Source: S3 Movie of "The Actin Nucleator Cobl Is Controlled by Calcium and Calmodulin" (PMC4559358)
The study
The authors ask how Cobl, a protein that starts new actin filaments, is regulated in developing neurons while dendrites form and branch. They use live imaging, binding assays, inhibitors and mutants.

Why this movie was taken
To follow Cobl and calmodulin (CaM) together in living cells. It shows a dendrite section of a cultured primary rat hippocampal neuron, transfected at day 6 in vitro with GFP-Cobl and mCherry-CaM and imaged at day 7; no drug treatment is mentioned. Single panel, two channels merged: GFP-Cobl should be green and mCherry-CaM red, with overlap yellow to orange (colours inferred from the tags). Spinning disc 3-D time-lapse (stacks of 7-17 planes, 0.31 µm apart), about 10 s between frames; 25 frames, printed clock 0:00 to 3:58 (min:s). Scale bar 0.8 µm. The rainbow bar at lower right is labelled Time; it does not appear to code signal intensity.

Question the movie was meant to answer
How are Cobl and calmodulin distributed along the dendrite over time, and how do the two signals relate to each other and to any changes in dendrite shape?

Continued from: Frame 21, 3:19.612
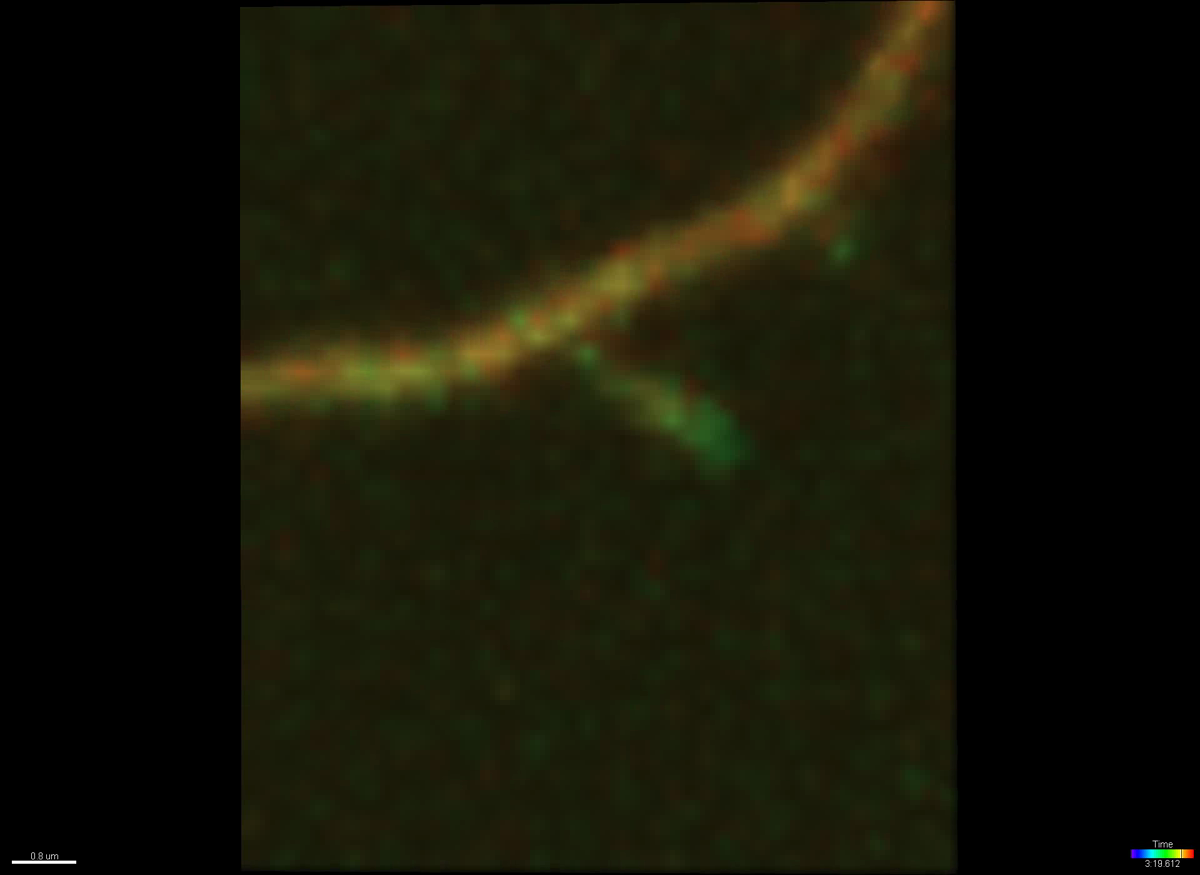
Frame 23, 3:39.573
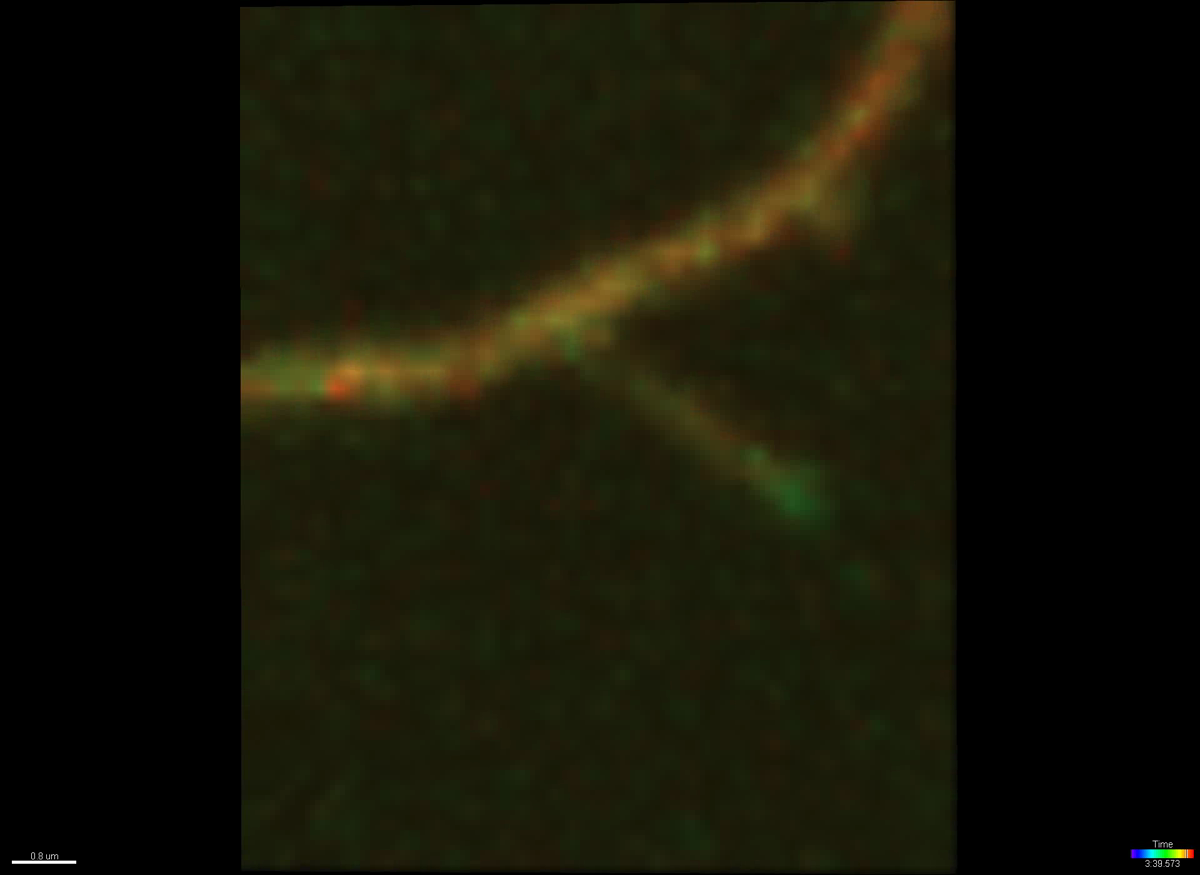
The dendrite extends its process steadily: it gains about 0.5 µm by 3:30 and about 0.8 µm more by 3:40, reaching roughly 3.5 µm beyond the shaft. This continues the growth that began after 3:10, at 0.05-0.08 µm/s, slower than the first outgrowth, and again fits actin assembly pushing the tip, though actin is unlabelled. The distal part, thick and club-like at 3:20, is now slender with a compact Cobl-rich tip, so some of the gain may come from material spreading along the process.

Calmodulin reaches as far as Cobl near the tip at 3:30, but by 3:40 the last 0.4 µm is mainly Cobl again, with both proteins dim along the stalk. This would fit calmodulin briefly acting on Cobl at the tip, but growth was already under way, the match lasts one frame, and tip movement between channel exposures could mimic it. A small Cobl-containing swelling now marks the base. Elsewhere in the shaft, well away from the process, a spot of calmodulin flares at 3:40 without matching Cobl.

At the sharper bend, the thin stub is replaced by a broad-based bump holding both proteins, so that site stays active without elongating.

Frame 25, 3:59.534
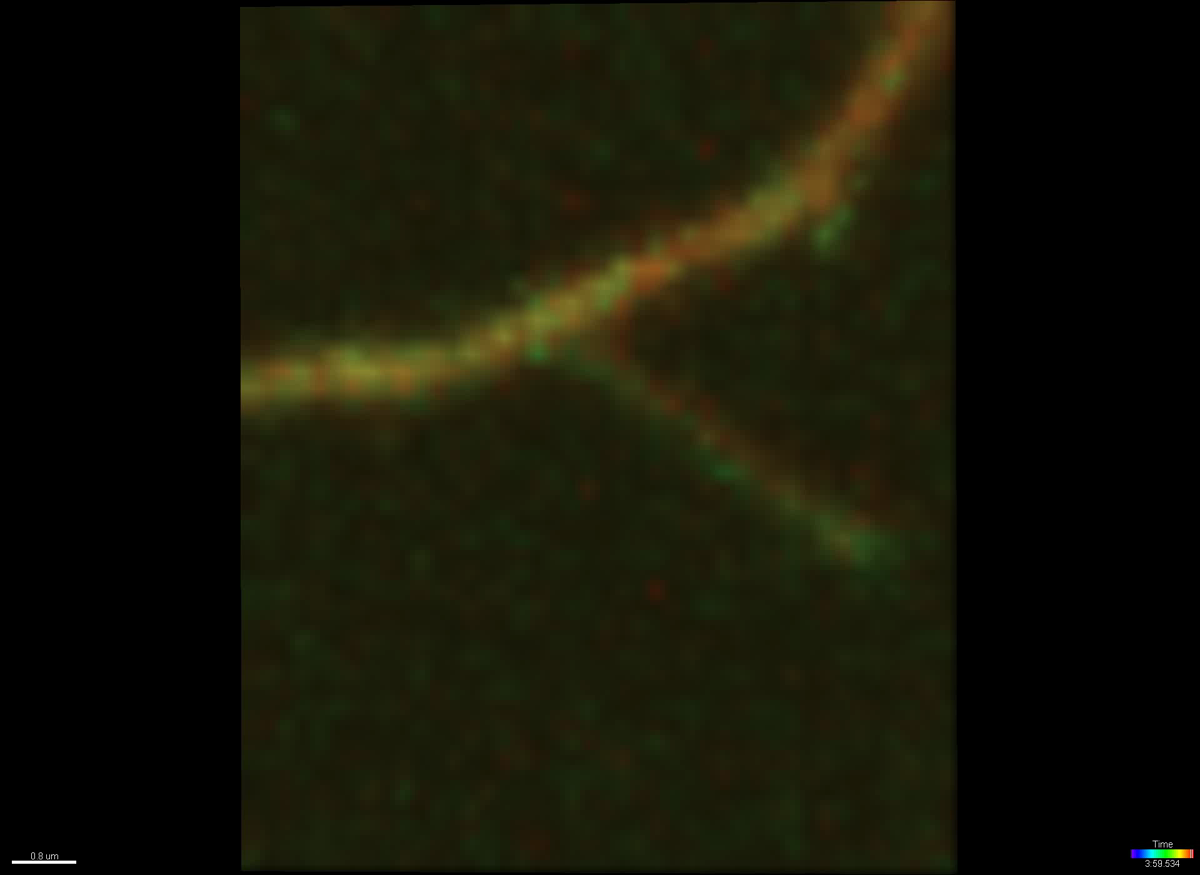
The dendrite keeps extending its process, but growth is slowing: it gains about 0.7 µm by 3:50 and only 0.3-0.4 µm more by 4:00, reaching about 4.5 µm beyond the shaft. Actin assembly probably still outpaces disassembly, by a smaller margin. At 3:50 Cobl sits in a swollen patch near the base, in a mixed patch with calmodulin farther out, and at the tip. By 4:00 the swelling is gone and the tip holds both proteins, so Cobl does not stay in one place as the process grows. Along the stalk the two lie side by side, but sideways movement between channel exposures could cause that. The base has widened into a small foot, and the process has lasted 80 s, yet nothing here shows microtubules entering to make it a stable branch.

At the sharper bend, the broad bump shrinks to a compact, Cobl-rich nub.

Overall, the three Cobl foci in which calmodulin rose clearly were each followed by outgrowth within 10-20 s, while a later focus with only a modest calmodulin rise was not. These images cannot show direct binding, calcium changes or causation.

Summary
This young dendrite repeatedly gathers Cobl, an actin nucleator, at short stretches of its shaft and pushes thin processes out at or beside them. Calmodulin, the calcium sensor, is present throughout the shaft and becomes locally stronger at these sites. At 0:00 the dendrite is smooth. Cobl concentrates beside the gentle bend by 0:30, calmodulin rises there about 10 s later, and a small bulge stands out at 1:00 but collapses by 1:10. At a second site both proteins are mildly raised at 1:00, Cobl surges at 1:10-1:20, calmodulin peaks at 1:30, and a process appears at 1:40 that is gone by 2:10. At a third site Cobl gathers at 2:10 and calmodulin is strong by 2:20. A new process stands just beyond it by 2:40, stalls until 3:10, then grows at roughly 0.05-0.08 µm/s before slowing, reaching about 4.5 µm at 4:00. Most attempts therefore fail and one lasts. Calmodulin, probably carrying calcium, may switch on Cobl already in place so that new actin filaments push outward, but calcium and actin are unlabelled. In other work on these neurons, Cobl's recruitment itself needed calmodulin (PMC4559444), so a small early amount of calmodulin may also help to bring Cobl in.

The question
The movie answers this partly. Both proteins occupy the whole shaft and are enriched unevenly, in foci lasting about 10-40 s. Cobl reaches 1.6-2 times the level of the neighbouring shaft and calmodulin about 1.5, at 0:40, 1:30 and 2:20; outgrowth is visible at 1:00, 1:40 and 2:40. Calmodulin peaks about 10 s after Cobl. Cobl rises at first with little or no further calmodulin gain, so simple thickening of the shaft does not explain the foci. Published averages likewise put both peaks 25-40 s before a protrusion, with no such accumulation of mCherry alone (PMC8282341), but report no clear gap between Cobl and calmodulin. A further Cobl focus at 3:00-3:10, with calmodulin only about a quarter above the shaft, produced nothing on the spot, which hints that the calmodulin rise matters. Both proteins enter the long process, whose tip is mainly Cobl at 3:20 and mixed at 4:00. With one dendrite, 10 s sampling and merged dim channels, the order is suggestive. Overlap at this resolution does not show binding or causation.

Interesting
1. Successive Cobl foci shift along the shaft, from beside the bend at 0:30 to nearly 1 µm away at 1:20 and about 2 µm away at 2:30, before the 3:00 focus forms back at about 1.5 µm. A travelling calcium or membrane signal could do this, or chance. Confidence is moderate for the shift, low for its cause. Test: image a calcium reporter with Cobl and compare site spacing with randomised positions.

2. The bump at the sharper bend, often Cobl-rich, is clear from about 1:40 to 4:00, changing shape without lasting elongation. Its filaments may turn over as fast as they form, or it may lack a partner needed to elongate. Confidence is moderate that it persists, low on cause. Test: add an actin marker and photobleach it, then locally uncage calcium.

3. The tip changes its Cobl-to-calmodulin balance (calmodulin-rich 3:00, Cobl-rich 3:20, both 3:30, Cobl-rich 3:40, both 4:00) while the process grows without obvious pauses after 3:10. Cobl could cycle between calmodulin-bound and free states, but the changes do not track growth. Confidence is low, since tip movement between exposures could mimic this. Test: simultaneous two-camera imaging at 1 s with a calmodulin-binding-deficient Cobl.

